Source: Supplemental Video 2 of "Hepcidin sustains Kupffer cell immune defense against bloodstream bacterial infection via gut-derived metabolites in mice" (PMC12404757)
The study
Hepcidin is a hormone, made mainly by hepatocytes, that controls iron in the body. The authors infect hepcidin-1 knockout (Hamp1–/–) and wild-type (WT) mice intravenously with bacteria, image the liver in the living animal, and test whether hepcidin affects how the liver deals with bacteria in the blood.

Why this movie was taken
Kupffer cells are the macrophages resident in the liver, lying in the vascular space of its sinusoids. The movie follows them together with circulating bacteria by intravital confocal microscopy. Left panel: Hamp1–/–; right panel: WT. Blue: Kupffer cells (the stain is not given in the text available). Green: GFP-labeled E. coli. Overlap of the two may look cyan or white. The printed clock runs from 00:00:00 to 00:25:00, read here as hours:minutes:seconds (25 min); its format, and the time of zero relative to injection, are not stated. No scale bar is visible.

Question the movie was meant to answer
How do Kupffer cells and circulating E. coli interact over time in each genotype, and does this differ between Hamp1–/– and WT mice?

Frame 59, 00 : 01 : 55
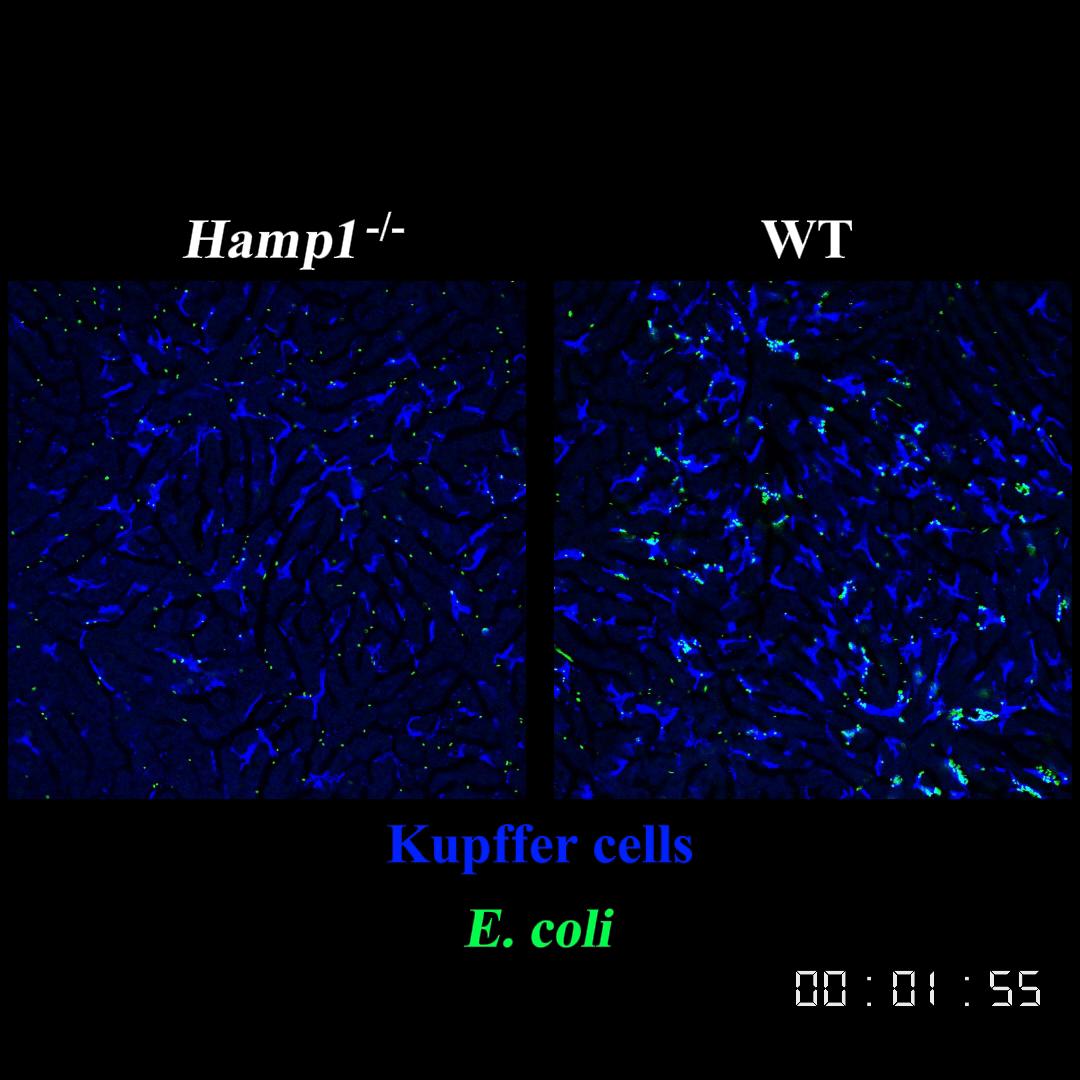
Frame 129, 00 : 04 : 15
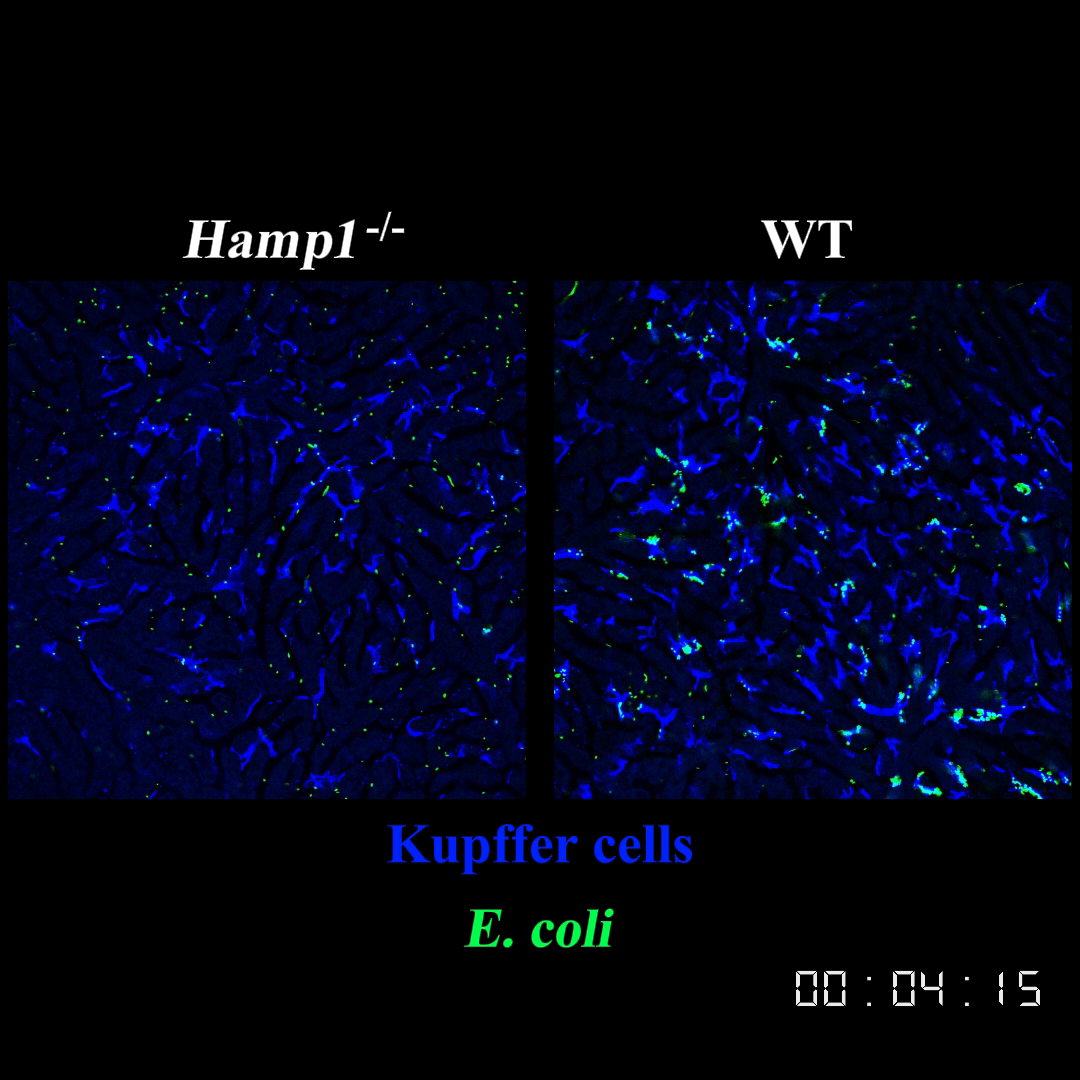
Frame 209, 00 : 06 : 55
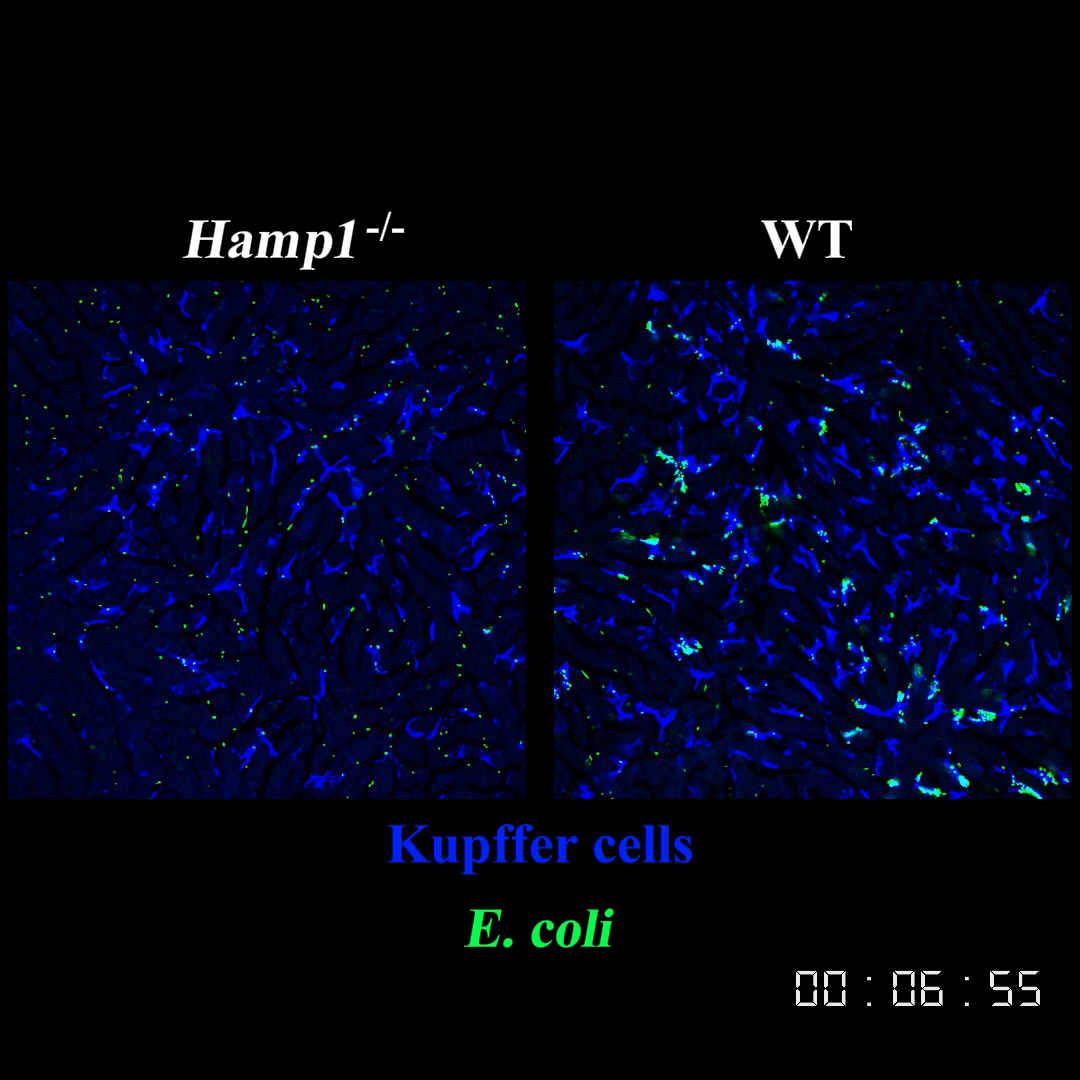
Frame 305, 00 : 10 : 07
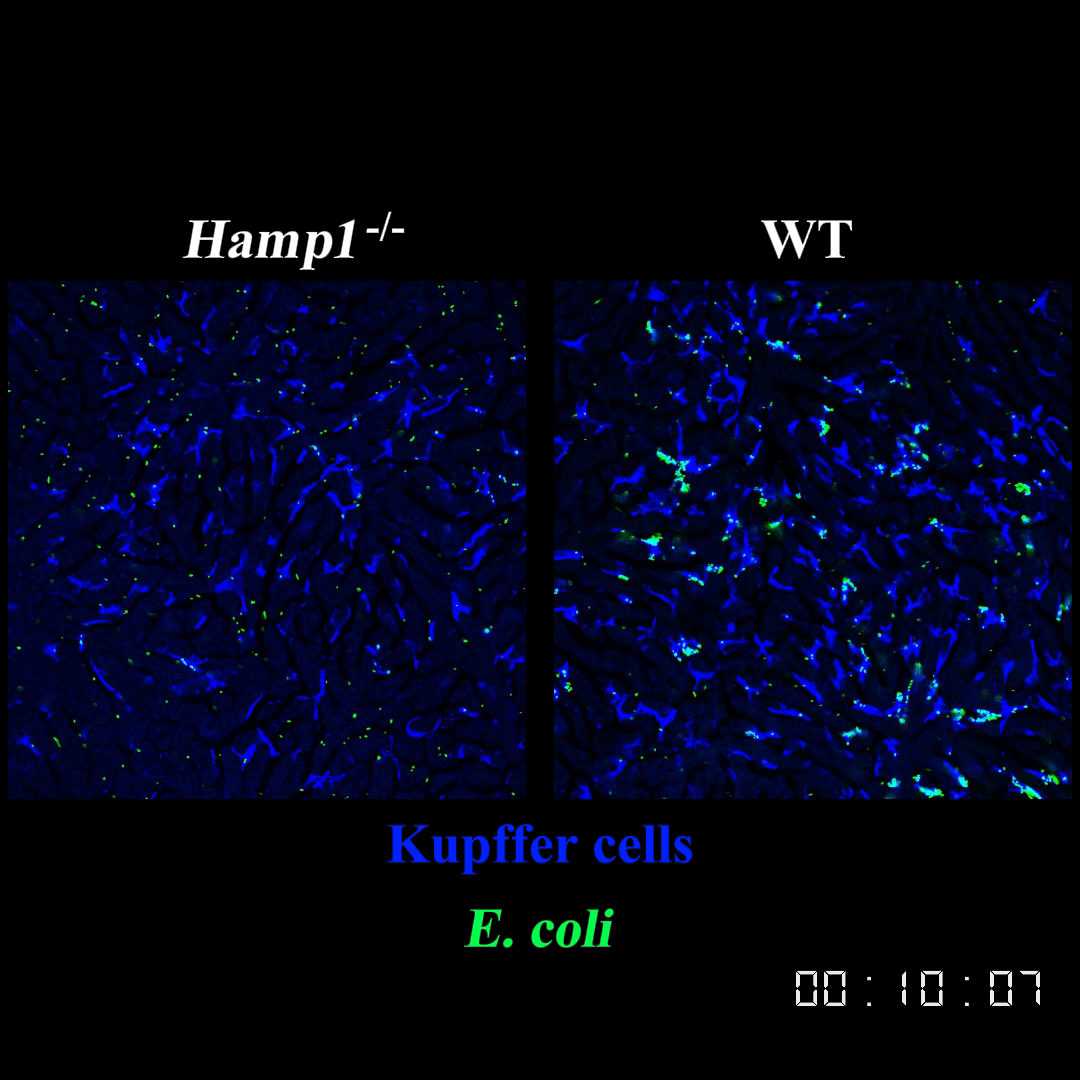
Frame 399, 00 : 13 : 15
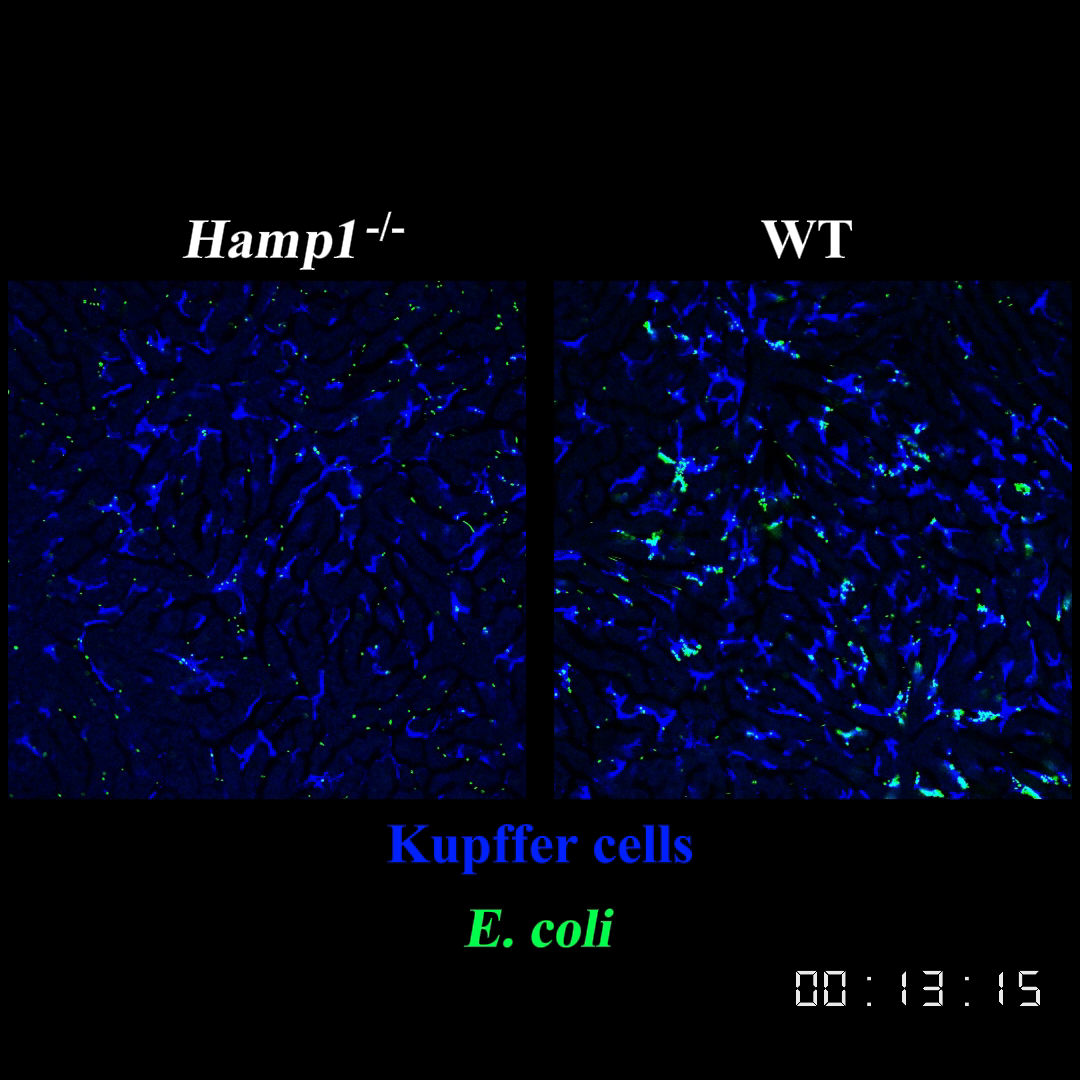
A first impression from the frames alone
Knockout bacteria become increasingly stationary outside macrophages. Frames and earlier counts: about one in eight off-Kupffer bacteria held a site for some 50 seconds early, rising to over a third by about 10 minutes and about four in ten later, and specific groups keep their sites for minutes. Established: Kupffer cells are normally the main site of arrest for E. coli in liver. Inference: a second, slower arrest process may appear when macrophage capture fails, such as endothelial adhesion, neutrophils or platelets, fibrin, or capillary plugging. A steady accumulation of rarely released bacteria could also give the rise without any change in the vessel.

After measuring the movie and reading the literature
Bacteria stall outside macrophages, at a steady rate
In one knockout mouse a growing share of bacteria away from stained liver macrophages stays put, but they stick and let go at nearly constant rates, and the share also rises in the normal mouse, so the rise by itself gives no sign of a new trapping process.

What holds these bacteria could not be tested: only F4/80 is labelled, in one plane, in one mouse per genotype here.

In the liver, blood-borne E. coli are normally stopped by Kupffer cells. The first reader saw more and more bacteria standing still in the hepcidin knockout where no Kupffer cell is visible, and asked whether a second trapping process takes over. The reader also named the alternative, simple accumulation.

The observation holds. With 176 distinct images and drift corrected, the off-Kupffer share staying put for about 50 s rises from 0.12 at 1-2 min to 0.35 at 10 min and 0.40 at the end; chance is about 0.01. The two named groups are real. Without the border the share peaks at 0.33 and then levels off.

The second-process reading is not supported. The number held stops rising at 6-8 min, near 55; after that the share rises because mobile bacteria are lost. Over 468 arrests, each mobile bacterium arrests at about 0.23 per minute with no trend (0.98 per 10 min, CI 0.85-1.12), and held ones leave at 0.20-0.30 per minute. Constant arrest with a fixed dwell distribution, fitted to the same data, comes within 0.03 of the curve, with a small systematic misfit. This is the refutation the reader wrote down, except that release is not rare: median dwell is 1.6 min among those held.

The rise is not special to the knockout. WT goes from 0.21 to about 0.52, and its arrest rate may even rise (1.25 per 10 min, CI 1.04-1.51). In four other E. coli movies 11 of 12 panels rise; 6 of the 7 well-populated, Kupffer-labelled ones do, the exception being a knockout control. One knockout panel (V6 control) has a rising arrest rate, so constancy is claimed only for this movie.

In this pair, arrest on Kupffer cells differs about tenfold per mobile bacterium, in the direction of Fig 2B; twice the mask area in WT contributes. Off-Kupffer arrest is similar.

New arrests favour places near held bacteria and places used before, in both genotypes. Hidden Kupffer cells, other leukocytes, endothelium or narrow segments would all fit. Dim blue under held spots favours hidden Kupffer cells in WT; the knockout signal is weak.

The figures viewed plot bacteria per field or per Kupffer cell; Figs 7-8 and supplementary figure pages were not viewed. Off-Kupffer deposition is already described for Klebsiella (PMC9342791). I rate this a real but ordinary approach to balance.

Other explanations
(1) A second, slower arrest process emerges in the knockout when capture fails: about 7%. Test needed: arrest per mobile bacterium rising in KO and not WT. It came out against: flat in KO (468 events), and if anything rising in WT. For: the V6 Hamp1-/- control's rate rises (0.12 to 0.41, then 0.23).
(2) Held bacteria sit on dim, unlabelled or out-of-plane Kupffer cells: about 35% as holder of many. For: WT background blue under 67 long-held spots 59 against 29 under single-image spots; in KO (89 long-held) 37.7 against 34.8, and simultaneous blue 54.6 against 46.0 (possibly green bleed); KO long-held spots gather near the border (49% within 40 px against 29% of mobile spots), where the upper and lower corners have less blue. Against: KO long-held spots lie a median 22 px from visible Kupffer cells, mobile ones 14. Needs z-stacks.
(3) Favoured sites: other leukocytes, platelets, endothelium or narrow segments: about 50% that some contribute. For: new arrest 3-12 px from a held one in 19% against 7.7% of mobile controls in KO (WT 15% against 5%); site reuse after more than 4 min 12% against 3% (WT 15.5% against 1.5%). These also fit hidden Kupffer cells. No label separates them.
(4) Chance overlap, drift or repeated frames: excluded.
(5) Slowing flow: not measured; not required by flat rates.
(2) and (3) can both hold and both fit the best explanation.

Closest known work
Nearest: PMC9342791 (opened by passages): liver intravital imaging of Klebsiella with F4/80 and CD31 labels; bacteria immobilized "on KCs and occasionally vascular wall", and deposited without apparent Kupffer cells, put down to out-of-focus Kupffer cells or sporadic wall binding; neutrophils occasionally carried bacteria. Same: off-Kupffer arrest and the same rivals. Left as new: only the arrest and release numbers over 25 min for E. coli in one Hamp1-/- and one WT field; none were seen in the passages read.
PMC13722319 (opened): review; Kupffer cells recruit neutrophils and platelets; cites Wang 2023, whose title names sinusoidal endothelial cells in vaccine-elicited capture (not found by search; not read).
PMC12705745 (opened): CRP-dependent Kupffer capture with LSEC label; passages read count Kupffer-immobilized bacteria.
PMC4389265 (abstract only): S. aureus mostly taken by Kupffer cells, then neutrophils and NETs anchored to the vessel wall.
PMC4972575 (Kupffer-platelet nucleation): not in the open collection.

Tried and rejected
Shifted-position null for chance re-detection. Thresholds 30/60, border removal, 10-px Kupffer distance. Duplicate frames collapsed before timing. Trend in arrest per mobile bacterium: none in KO, 1.25-fold per 10 min in WT. Site reuse as broken tracks: persists with a gap above 4 min, though it falls from 20% to 12% in KO, so some of the short-gap reuse may be fragments. Groups as a crawling cell: upper-right centroid shifts about 7 px by 9 min, then is near (43,491) except one window at (38,494); no sustained crawling. KO-only rise: fails, as WT rises too.

